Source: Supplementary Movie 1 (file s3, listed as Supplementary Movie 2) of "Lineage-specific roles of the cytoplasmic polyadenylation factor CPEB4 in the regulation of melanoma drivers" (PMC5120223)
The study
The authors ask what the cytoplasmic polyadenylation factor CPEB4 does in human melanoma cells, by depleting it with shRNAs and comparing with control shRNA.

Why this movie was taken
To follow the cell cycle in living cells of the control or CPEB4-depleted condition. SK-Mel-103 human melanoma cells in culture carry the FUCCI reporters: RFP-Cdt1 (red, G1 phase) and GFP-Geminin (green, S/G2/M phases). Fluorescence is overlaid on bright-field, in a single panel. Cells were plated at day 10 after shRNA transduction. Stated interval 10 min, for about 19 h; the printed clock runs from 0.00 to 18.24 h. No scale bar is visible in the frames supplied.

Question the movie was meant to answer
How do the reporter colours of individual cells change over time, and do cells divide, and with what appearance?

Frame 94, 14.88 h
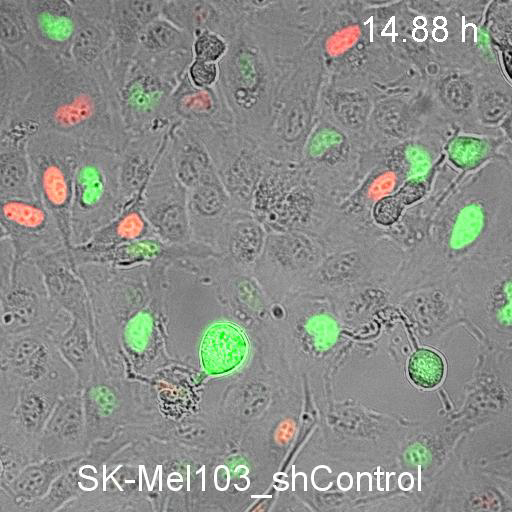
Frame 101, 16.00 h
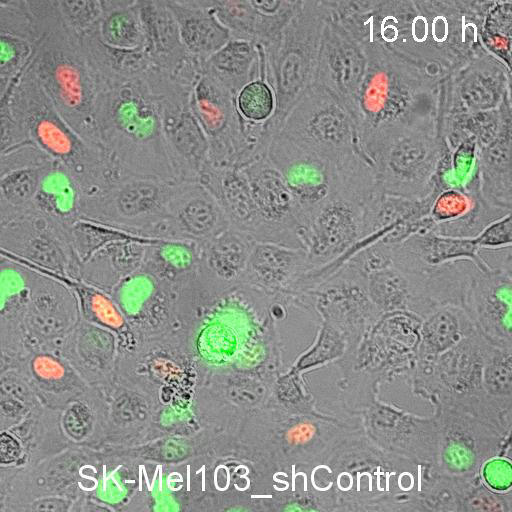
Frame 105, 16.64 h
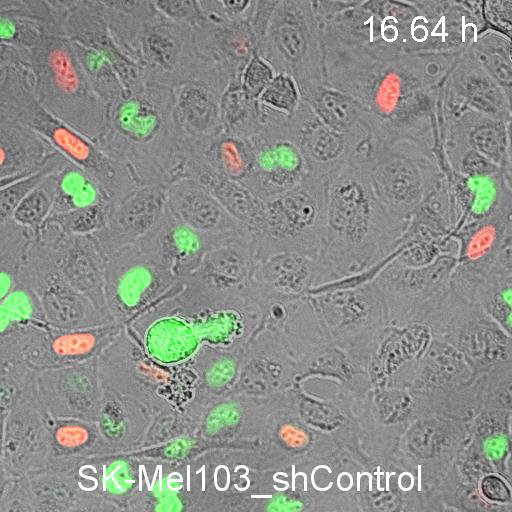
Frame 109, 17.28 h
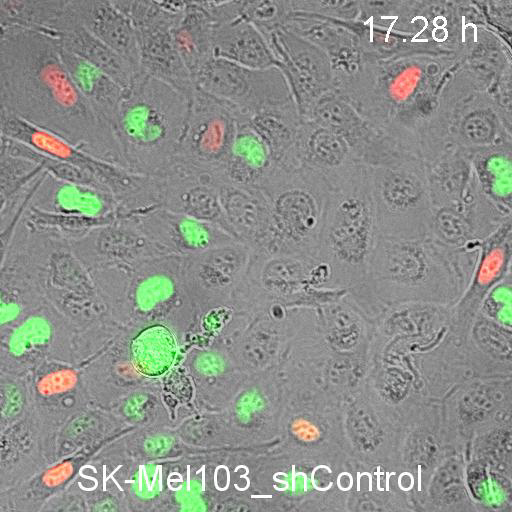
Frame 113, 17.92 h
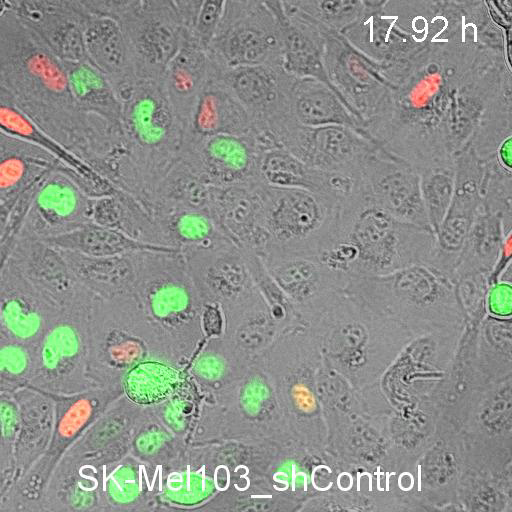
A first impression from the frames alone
A shed fragment may leave mitosis by itself while the connected main body stays arrested. Seen: the second lobe was Geminin-filled. Its neck thins to a beaded tether by 16.96-17.28 h. Geminin then fades from the fragment by 17.76 h, and the fragment flattens and elongates by 18.24 h. The main body stays rounded and Geminin-bright. The first lobe also lost Geminin by 14.72 h while attached by a narrow neck. Established: unattached kinetochores make a diffusible APC/C inhibitor, and mitotic exit brings both Geminin destruction and respreading. Inference: a fragment with few or no kinetochores, cut off by a thin neck, could lose the inhibitor, activate APC/C locally and respread, a natural test of how far the checkpoint signal reaches. The notes favoured drainage or leakage, but flattening after the loss fits exit at least as well.

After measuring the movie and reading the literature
Tethered cell lobe loses division marker first
In one giant melanoma cell stuck in division, two pinched-off lobes lost the division-phase marker Geminin while the main body kept it, and one of the two then flattened on the dish; whether that lobe left division on its own, leaked or was dying cannot be told from this movie.

The decisive tests cannot be run on this file. There is no leak marker, no chromatin or cyclin label, no proteasome inhibition, and no way to see whether the strand is open. The one test that could be run, fragment area against Geminin, came out inconclusive. What follows is one cell.

A giant cell in the control-labelled movie enters mitosis between frames 78 and 79 and is still round and green at the end, about 5.8 h later. It puts out two main lobes. Both lose Geminin before the body does (2 of 2); one of them then flattens (1 of 2).

The second lobe appears at frames 95-97 and is drawn into beads on a strand by 107-110. Its summed green is 24202 at frame 109, 17385 at 110, 2613 at 111 and 11 at 112, while a disc on the body stays between 107 and 125. No green remains in a stretched display. The lumpy fragment becomes a smooth dark ball, then an oval, a triangle and a thin sheet. Its long axis grows from 29 to 42 px and its contrast drops, but its area only rises from 432 to 521 px.

I first reported that the fragment keeps its size. That does not stand: the first mask included surroundings, and the tighter one allows shrinkage.

Other results also count against an independent exit. The fade takes 3-5 intervals, against one in 3 of 3 ordinary mitoses. The first lobe loses its green at 90-93 and stays granular to the end. The body dims slightly. In the other movie the one lobed cell loses Geminin in all its parts within one interval, so separate loss is seen in 1 of 2 lobed cells.

In favour, mixing with a bright body cannot bring a lobe to zero, and a ball that later flattens does not look like a burst ghost. In the other movie, loss followed by spreading is what a real exit looks like.

I put local exit at about 40%, a dying fragment at 25% and a leak at 20%. The idea that a thin neck shielded the lobe from the kinetochore-made inhibitor is untested, about 20%.

The paper does not discuss this cell in the text searched; Fig. 4 and the whole supplementary text were checked. The nearest paper opened says that spindles in fused mammalian cells enter anaphase together because the inhibitor spreads. Loss at different times in parts joined by a neck is what I did not find, in a limited search with two key papers closed.

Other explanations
1. Very unequal or multipolar division, the lobe carrying chromosomes: about 15%, counted inside the 40%. For: giant cell, dumbbell at 96-97. Against: the body does not exit with it.
2. Dying or caspase-degraded fragment: about 25%. For: blebbing and beading, slow fade, lobe 1 granular and never spreading. Against: lobe 2 becomes smooth and flattens.
3. Membrane leak, perhaps resealed: about 20%. For: no leak control; 85% of the remaining green goes in one interval (110-111). Against: dark-rimmed ball at 111-112 and later flattening.
4. Material withdrawn into the body: about 8%. For: area may shrink. Against: withdrawal lowers amount, not concentration to zero.
5. Thinness, focus or display floor: about 7%. For: beading thins it at 108-110. Against: at 112 it is a dark ball with zero green.
6. Another cell mistaken for the fragment: rejected, identity is continuous.

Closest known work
Nearest opened: PMC6602339 (passages only). It states that in fused mammalian cells both spindles entered anaphase synchronously, so the inhibitor moves through cytoplasm (citing Heasley 2017). Same: reach of the inhibitor. Left as new: parts of one cell joined by a narrow neck that lose Geminin at different times, seen in 1 cell, cause untested.
PMC7877541 (opened, a check, passages): checkpoint signal spreads through spindle and cytoplasm; no fragments.
PMC4089188 (opened, a check, passages): giant cancer cells give off small cells by budding; no reporter timing in the passages read.
PMC5415015 (Heasley 2017) and PMC4748171 (cell size and checkpoint): tried, not available.
Abstracts only: PMC5922972 (frog-extract droplets, some cytoplasm-only, cycle), PMC5286211 (yeast compartment control of exit), PMC4552846 (anucleate fragments bleb).

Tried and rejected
My own earlier claim that the fragment keeps its size: withdrawn, because the first mask took in surroundings and the tighter one is noisy and allows shrinkage. Lobe 1 as a full repeat: rejected, loss without spreading. Spliced frames: no sign. Display floor as sole cause: rejected. Neighbour confusion: rejected for lobe 2; the red nucleus by lobe 1 is a separate cell. Body concentration: only partly usable, 35-60% of its pixels clip. Ten literature searches, several off-topic.

